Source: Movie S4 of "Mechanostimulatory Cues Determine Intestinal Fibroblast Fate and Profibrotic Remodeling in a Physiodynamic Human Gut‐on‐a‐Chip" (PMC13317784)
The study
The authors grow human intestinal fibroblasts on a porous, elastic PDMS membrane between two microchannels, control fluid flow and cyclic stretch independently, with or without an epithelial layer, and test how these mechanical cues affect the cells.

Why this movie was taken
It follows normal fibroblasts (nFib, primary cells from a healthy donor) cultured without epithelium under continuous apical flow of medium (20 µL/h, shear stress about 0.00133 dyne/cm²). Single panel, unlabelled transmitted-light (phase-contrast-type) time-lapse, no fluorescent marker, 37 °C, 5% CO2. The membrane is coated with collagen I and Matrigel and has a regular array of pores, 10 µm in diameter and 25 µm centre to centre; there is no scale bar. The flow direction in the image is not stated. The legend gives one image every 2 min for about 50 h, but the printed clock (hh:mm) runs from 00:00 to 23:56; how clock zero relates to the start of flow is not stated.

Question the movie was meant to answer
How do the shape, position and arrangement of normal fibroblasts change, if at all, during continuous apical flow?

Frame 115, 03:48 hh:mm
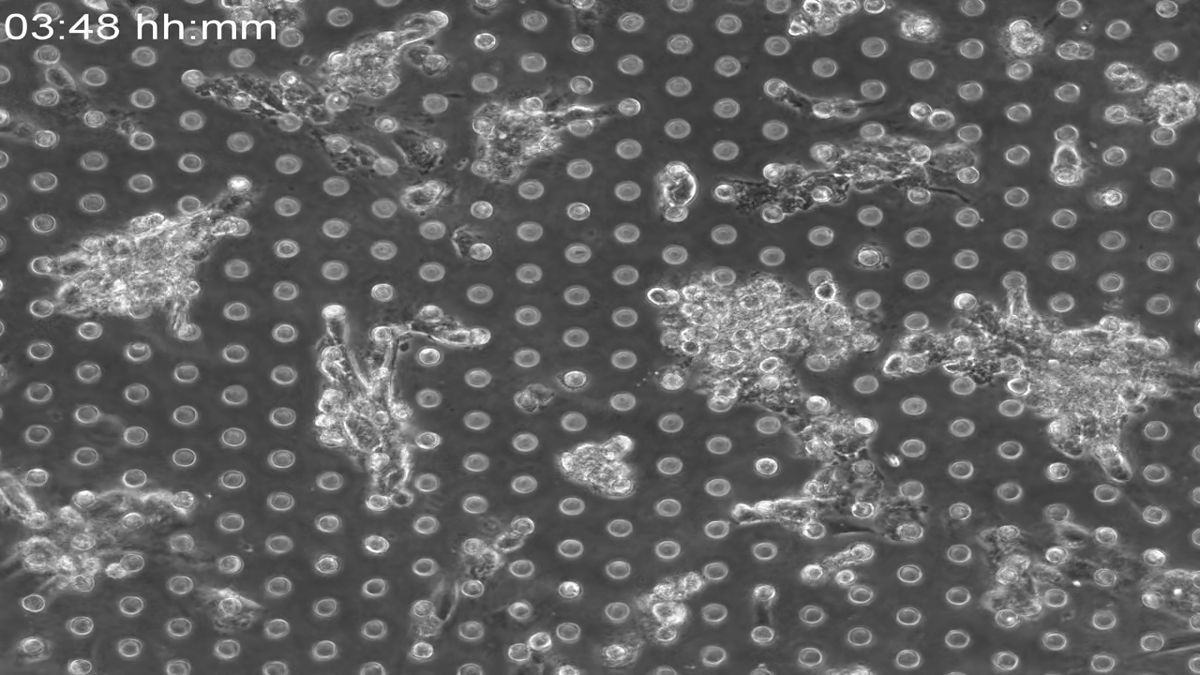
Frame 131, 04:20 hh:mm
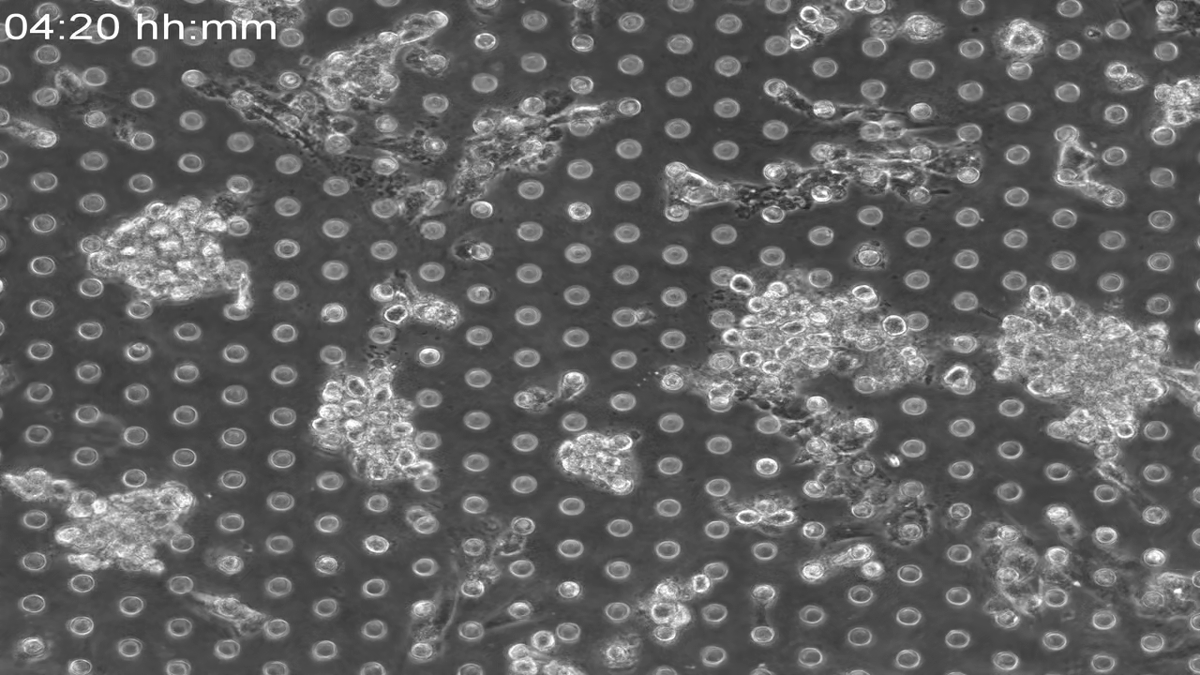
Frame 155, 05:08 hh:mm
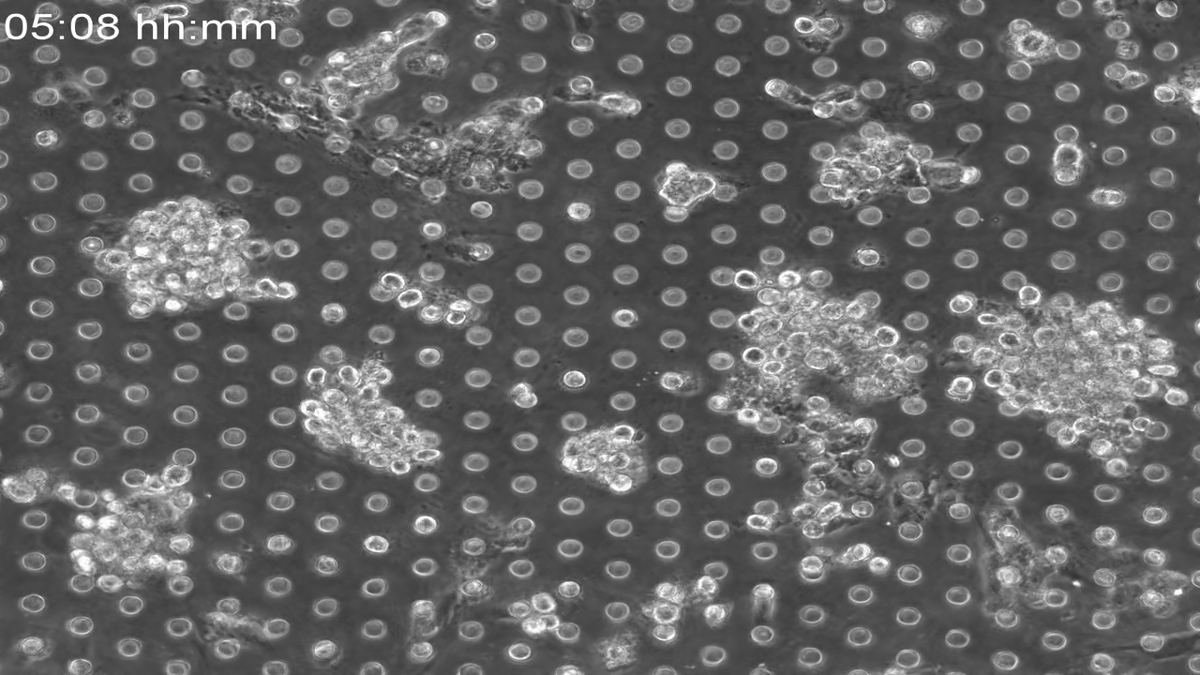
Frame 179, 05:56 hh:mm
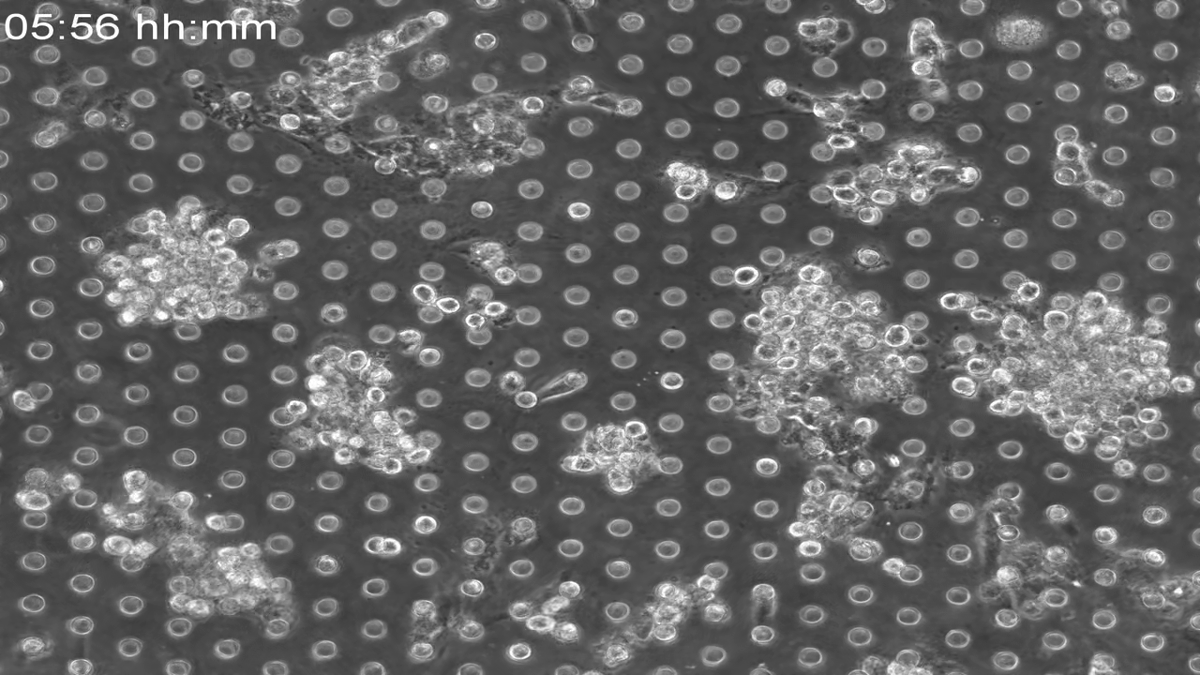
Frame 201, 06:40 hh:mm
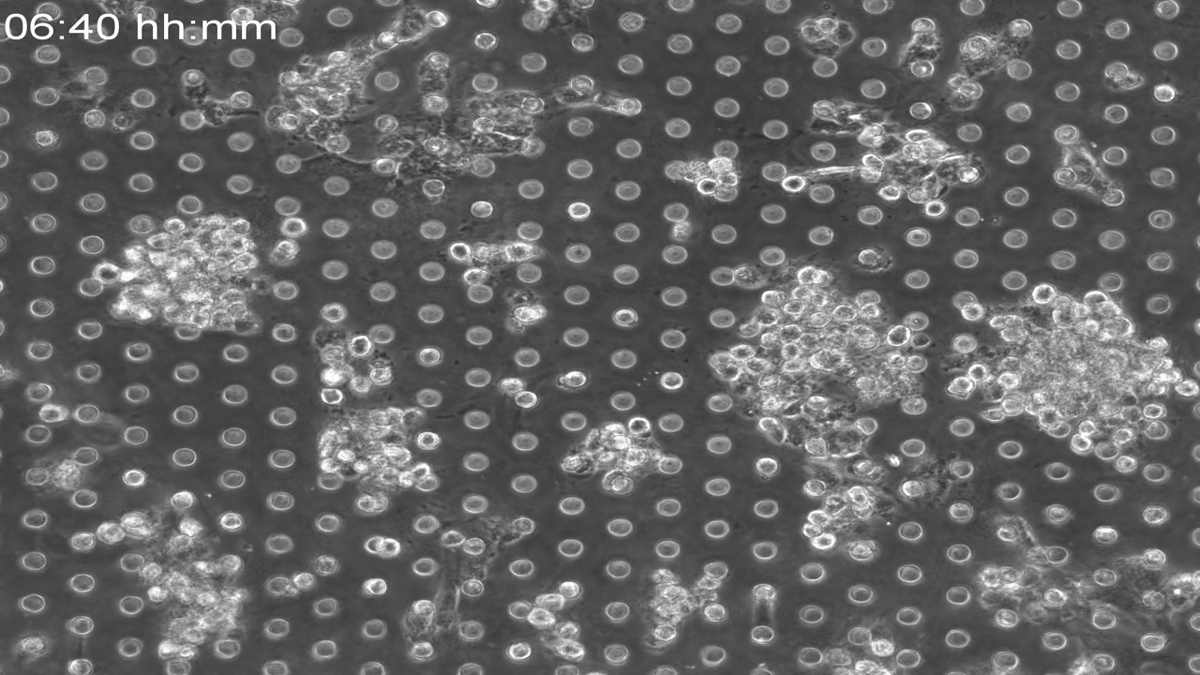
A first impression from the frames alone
Collapse resembles active dewetting, and its order seems to follow island shape rather than position across the field. Seen: the small island below the centre is already compact by about 00:40-01:20. The larger central island collapses from 02:56 and the other broad islands by about 04:20. The thin, stretched upper-right strand parts only after about 04:44, and the upper-left groups keep parts extended until about 07:12-07:24. No front crosses the field in one direction. Established: cell islands can switch from spread to rounded when contractility and cohesion exceed traction on the substrate, and in epithelial islands the switch depends on size. Inference: these fibroblasts may cross a similar threshold, with elongated, multiply anchored groups holding out longest. This would separate a cell-mechanical trigger from a flow or medium front. There are few islands, and local coat quality could give the same order.

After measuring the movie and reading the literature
Fibroblast patches snap round; shape rule unsupported
Patches of gut fibroblasts under slow flow suddenly let go of the membrane and round up, five large ones within about 50 minutes, but in this one movie the order is not explained by how elongated each patch was, and too few patches exist to settle whether size or position matters.

What cannot be tested comes first: there is no flow-free time-lapse, no marker of adhesion or contractility, one field, and 11 usable patches. Cause is therefore inferred.

What is seen: for three hours the large fibroblast patches draw in their edges, then let go; the left one loses most of its spread shape in about 24 minutes, with one edge jumping within a 4-minute interval. 7 of 11 patches show a clear lasting brightness step: central 3.07 h, left 3.40, left-centre 3.67, lower-left 3.73, right 3.87, upper-right strand 5.00, central tail 5.47. An eighth, the small island, has a weak step; three stay spread to 9 h. There are no splices or lateral drift. Focus drifts mildly in the same window, but too little to explain it. The absence of a left-to-right front is real.

The proposed rule is not supported. The small 'early' island was torn from the central one and compact by 00:28-00:44, but its cells rounded with the others at about 03:52-04:48. The image is stretched about 1.3-fold horizontally, so shapes were corrected. Over 18 analysis variants, aspect ratio and solidity never predict order (0 of 18). Area always trends larger-first, the reverse of 'small first', and reaches p<0.05 in 3 of 18. Distance from mid-height tracks order in 18 of 18, but it was chosen afterwards, rests on the three non-collapsers, and is confounded with size; among the eight patches with onsets it is not significant. Power is low (29% for a true correlation of 0.5 at n=11), so a moderate size, shape or position effect is not excluded. 'Shape rather than position' cannot be claimed from this field.

A cohesive tissue transition is not required: in 2 of 2 few-cell groups examined, some cells round in the same period, though the automatic trace of one missed it and a neighbouring cell's outline widened. The products are loose round cells. Adhesion loss under cell tension is sufficient, and the paper reports that chain under apical shear, with MMP rescue, and calls this movie aggregation of survivors. Figures 2-6 show no island timing.

The clustering in time appears in this movie and not in S3, the only comparable one (0 of 1). The nearest other paper opened is a review of epithelial de-wetting. What remains new is an unreplicated description of island timing.

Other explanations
(1) Active dewetting set by island size or shape: FOR, retraction under tension; area trend larger-first in 18 of 18 variants, p<0.05 in 3 of 18. AGAINST, aspect ratio and solidity 0 of 18; the trend is opposite to 'small island first'; few-cell groups round too. Low power means a moderate effect is not excluded. About 15%. (2) Position (flow, coat, channel geometry): FOR, mid-line distance p<0.03 in 18 of 18 variants. AGAINST, post hoc, one field, depends on the 3 non-collapsers, not significant in the 8 with onsets (p 0.23), no left-right order, flow direction unstated; larger patches sit near the middle, so area and position are confounded. About 17%. (3) A shared timed change (medium, pH, temperature): FOR, 5 large patches within 48 min. AGAINST, neighbours stay spread, no jump in image brightness. About 7%. (4) Focus or display artefact: mild focus drift overlaps the window but shape and area change as well; about 1%.

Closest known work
PMC13317784 (source; opened): same movie; reports shear-induced shrinkage, detachment and aggregation; lacks island timing, which is all that is left as new (7 of 11 patches, one field, unreplicated). PMC11378474 (opened, passages): nearest other paper opened; review of epithelial active wetting/de-wetting (traction against intercellular contractility), citing Pérez-González and Douezan and Brochard-Wyart; same kind of retraction, but epithelial and without flow. Those primary papers were not opened, so the claimed size dependence is not verified here. PMC13274700 (abstract only): detaching fibroblast sheets contract anisotropically; same recoil of a tensed sheet, but patterned whole sheets. PMC11908352 (opened for keywords, no match).

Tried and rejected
Splices, repeats, lateral drift: none. Focus as cause: too small. Front by tiles: none in x; y rho 0.38, p 0.013, neighbouring tiles not independent. S3 as the earlier part of the same field: peak 21.7 against 12-18 for flipped negatives and 49-88 for true matches, at an implausible shift; rejected (first attempt, a check, gave no output). Area-drop timing: unreliable because patches merge and cross box borders. Matrix film peeling: inconclusive. My first statement that every size and shape test gives p>0.1 did not survive the extra variants and is withdrawn for area.

